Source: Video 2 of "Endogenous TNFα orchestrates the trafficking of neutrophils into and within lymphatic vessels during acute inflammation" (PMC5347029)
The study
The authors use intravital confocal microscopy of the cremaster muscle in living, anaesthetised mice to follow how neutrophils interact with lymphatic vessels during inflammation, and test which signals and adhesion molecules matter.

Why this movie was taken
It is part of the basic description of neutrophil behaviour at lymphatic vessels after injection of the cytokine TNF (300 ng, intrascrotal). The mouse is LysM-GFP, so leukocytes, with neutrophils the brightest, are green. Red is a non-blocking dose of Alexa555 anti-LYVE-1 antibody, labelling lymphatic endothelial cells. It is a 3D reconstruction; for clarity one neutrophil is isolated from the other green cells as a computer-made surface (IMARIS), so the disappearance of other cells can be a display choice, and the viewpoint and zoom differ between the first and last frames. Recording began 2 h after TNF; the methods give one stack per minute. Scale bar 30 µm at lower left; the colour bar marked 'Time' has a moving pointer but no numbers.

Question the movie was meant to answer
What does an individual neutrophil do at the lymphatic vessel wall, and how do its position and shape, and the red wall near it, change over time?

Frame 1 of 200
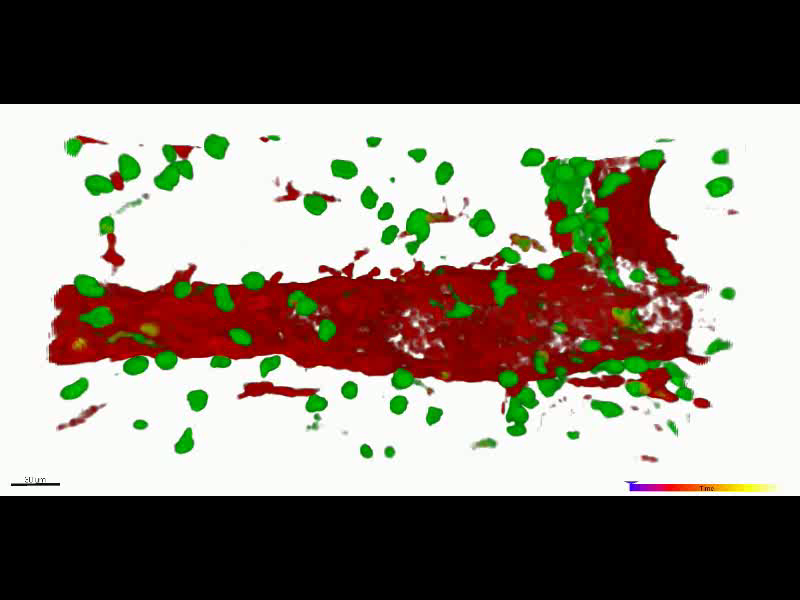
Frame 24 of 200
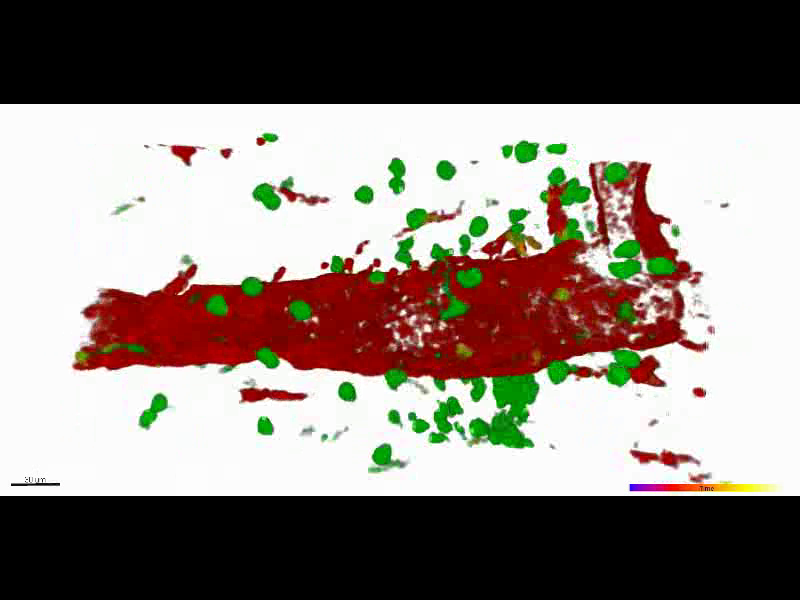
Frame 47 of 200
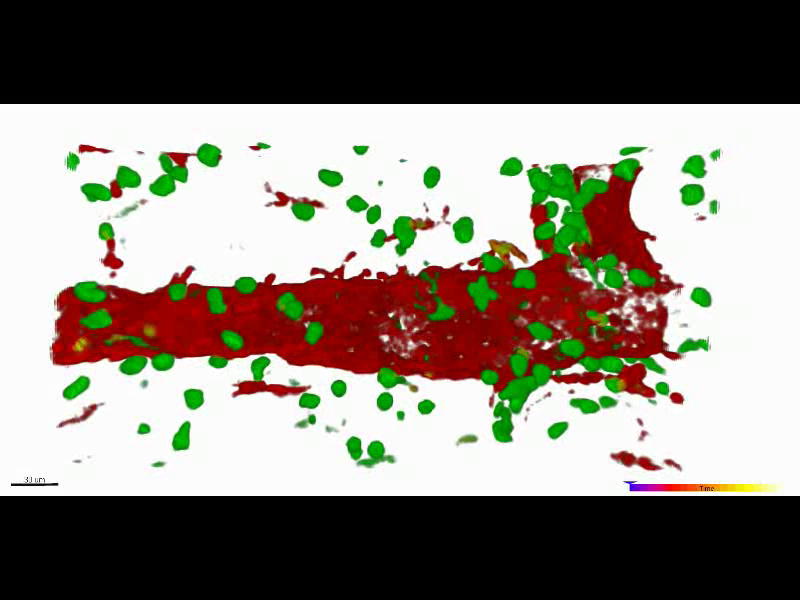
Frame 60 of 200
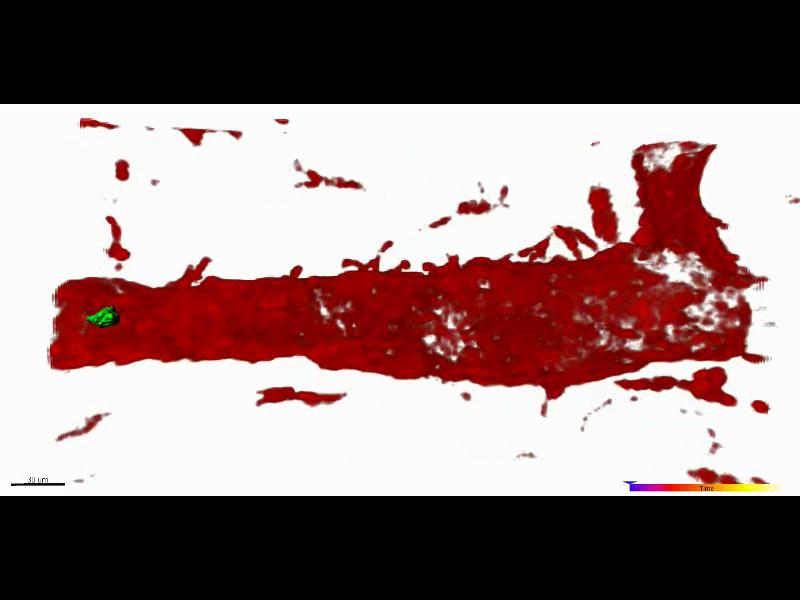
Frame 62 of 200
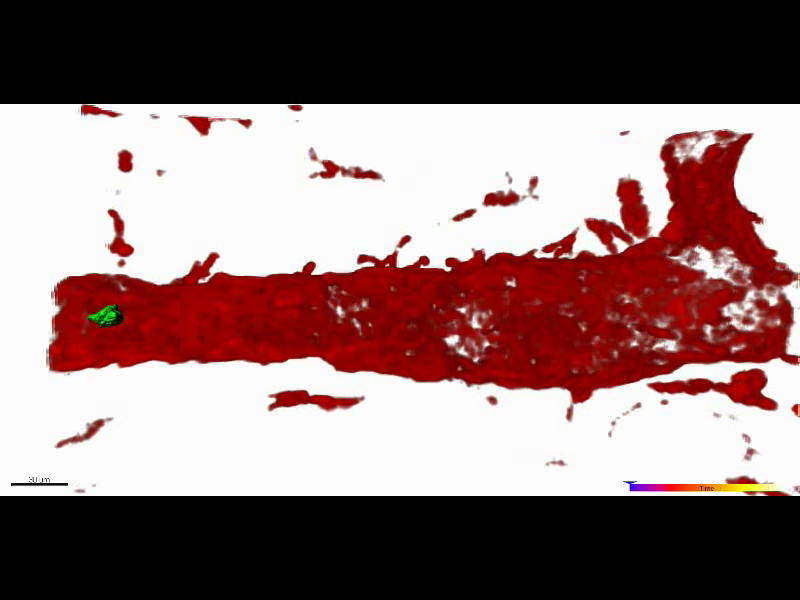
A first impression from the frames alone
A veiled neutrophil crawls along the lymphatic, in the opposite direction to the outside neutrophil followed later. Frames: a mixed-signal cell moves nearly 40 µm away from the junction, about 3 µm per time point. The isolated cell, still outside, crawls about 13 µm the other way before burial. Established: neutrophils can crawl on endothelium, and lymph flow and chemokine gradients can direct cells inside lymphatics. Inference: the veiled cell may crawl on the luminal face, guided by flow or luminal chemokine, while outside cells follow a different cue. Its track is faint for two or three time points and its luminal position is not proven.

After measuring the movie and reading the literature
Half-hidden cell crawls along a lymph vessel
One half-hidden white blood cell probably creeps about 40 µm along the lymph vessel, but both half-hidden and uncovered cells move in both directions, and the source paper already reports and counts crawling with and against lymph flow inside these vessels.

What could not be tested comes first. The movie has no cross-section of this cell and no marker of lymph flow, so neither its position inside the vessel nor any guiding cue is tested. The two tests that could be run came out against the stronger claims.

Neutrophils that enter a lymphatic can crawl along its inner wall. The first reader saw a half-hidden green cell move left, away from the branch junction, while the neutrophil featured later moves right, and suggested different cues inside and outside.

The movement is there. A mixed red/green blob goes from x=561 to 497 px in frames 24-37, 39 µm, far more than landmark drift or a static veiled neighbour. That it is one cell is less sure: nothing exceeds background in frames 31-32, a second cell became veiled 10-20 px away in frames 20-22, and a tighter linking radius keeps only 21.5 µm of the track.

The speed needs correcting: each movie frame here spans about 2.1 stacks, so net speed is about 1.4 µm/min and path speed at least 2.5, below the paper's means of about 4.3 with flow and 3.4 against.

The featured neutrophil helps to read the veil. It is plain green to frame 13, veiled from 14 to 22, then gone, and the authors' end-on view places it inside at about frame 14-15. A veil therefore fits a cell that has entered, but that is one cell, and a position within the wall remains possible.

The direction contrast fails on counting. Of 7 veiled tracks on the trunk, 1 moves left, 1 right and 5 stay; of 10 uncovered tracks, 3 move left, 1 right and 6 stay. The one uncovered cell moving right is the featured neutrophil, so it was an unrepresentative comparison. These are few cells in one rendered movie, and a weak bias is not excluded.

The paper covers the biology: luminal crawling with cross-sections, 64% with flow and 36% against, dependence on TNF, ICAM-1 and MAC-1, a CCL21 gradient along the vessel after antigen sensitisation, and a summary scheme. Its other movies show crawling in 5 of 5 opened. A review describes semi-random crawling with direction changes for dendritic cells and T cells.

Verdict: probably one further, undescribed example of behaviour the paper reports. Raw stacks at frames 21-37 would settle the cell's identity and position.

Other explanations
1) Two cells joined: about 40%. For: nothing above background in f31-32, a second veiled cell nearby, two pieces in f25, radius-dependent link. Against: mostly leftward course and similar veil.
2) Cell within the wall or between wall and basement membrane: about 30%. For: a mixed colour needs a shallow depth; the isolated cell later fades out completely. Against: that cell is veiled at about the time the end-on view places it inside.
3) Cell behind the vessel: about 5%; the wall near the junction has see-through patches.
4) LYVE-1-positive GFP macrophage: about 5%; static mixed blobs exist, but this one travels.
5) Drift or changing viewpoint: rejected.
6) Different cues inside and outside: uncovered cells go left 3 to 1 among movers, the same way as the focal cell, and a veiled cell goes right. Too few cells to exclude a weak bias.
(1 concerns identity and 2-4 position, so the figures do not add to 100%.)

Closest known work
Nearest: PMC5347029 (source; passages and Figs 1, 5, 7, 8, S8 opened): same tissue, stimulus and behaviour, both directions counted. What is left as new: only that one more, undescribed cell in Video 2 probably does this; no new biology.
PMC6426755 (review, passages opened): semi-random crawling inside initial lymphatics with frequent direction changes, guided by luminal CCL21, traction by ICAM-1; mainly dendritic cells and T cells.
PMC6440485 (passages opened): dendritic cells and T cells migrate, patrol and arrest inside skin lymphatic capillaries; other cells and tissue.
PMC8393351 (review, passages opened): restates the source finding.

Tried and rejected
Drift. First linking of all cells, replaced for counting by the trunk-masked version at two radii; in the untrimmed linking another unveiled cell, (234,343) to (275,359), went 25 µm right, but it meets a neighbour at the trunk edge, where identities may swap, and it is not among the a check movers. One veiled cell near (150,330) goes left in f1-3 and right by f8, identity across f4-5 inferred. A veiled cell at (306,349) reads 10 µm left to f37 but is back at (303,348) in f38, so it counts as static. Inferring flow from vessel shape: rejected. A robust line fit to the replay pointer failed on bad frames, so discrete steps were used. Video 8 not opened (movie limit).

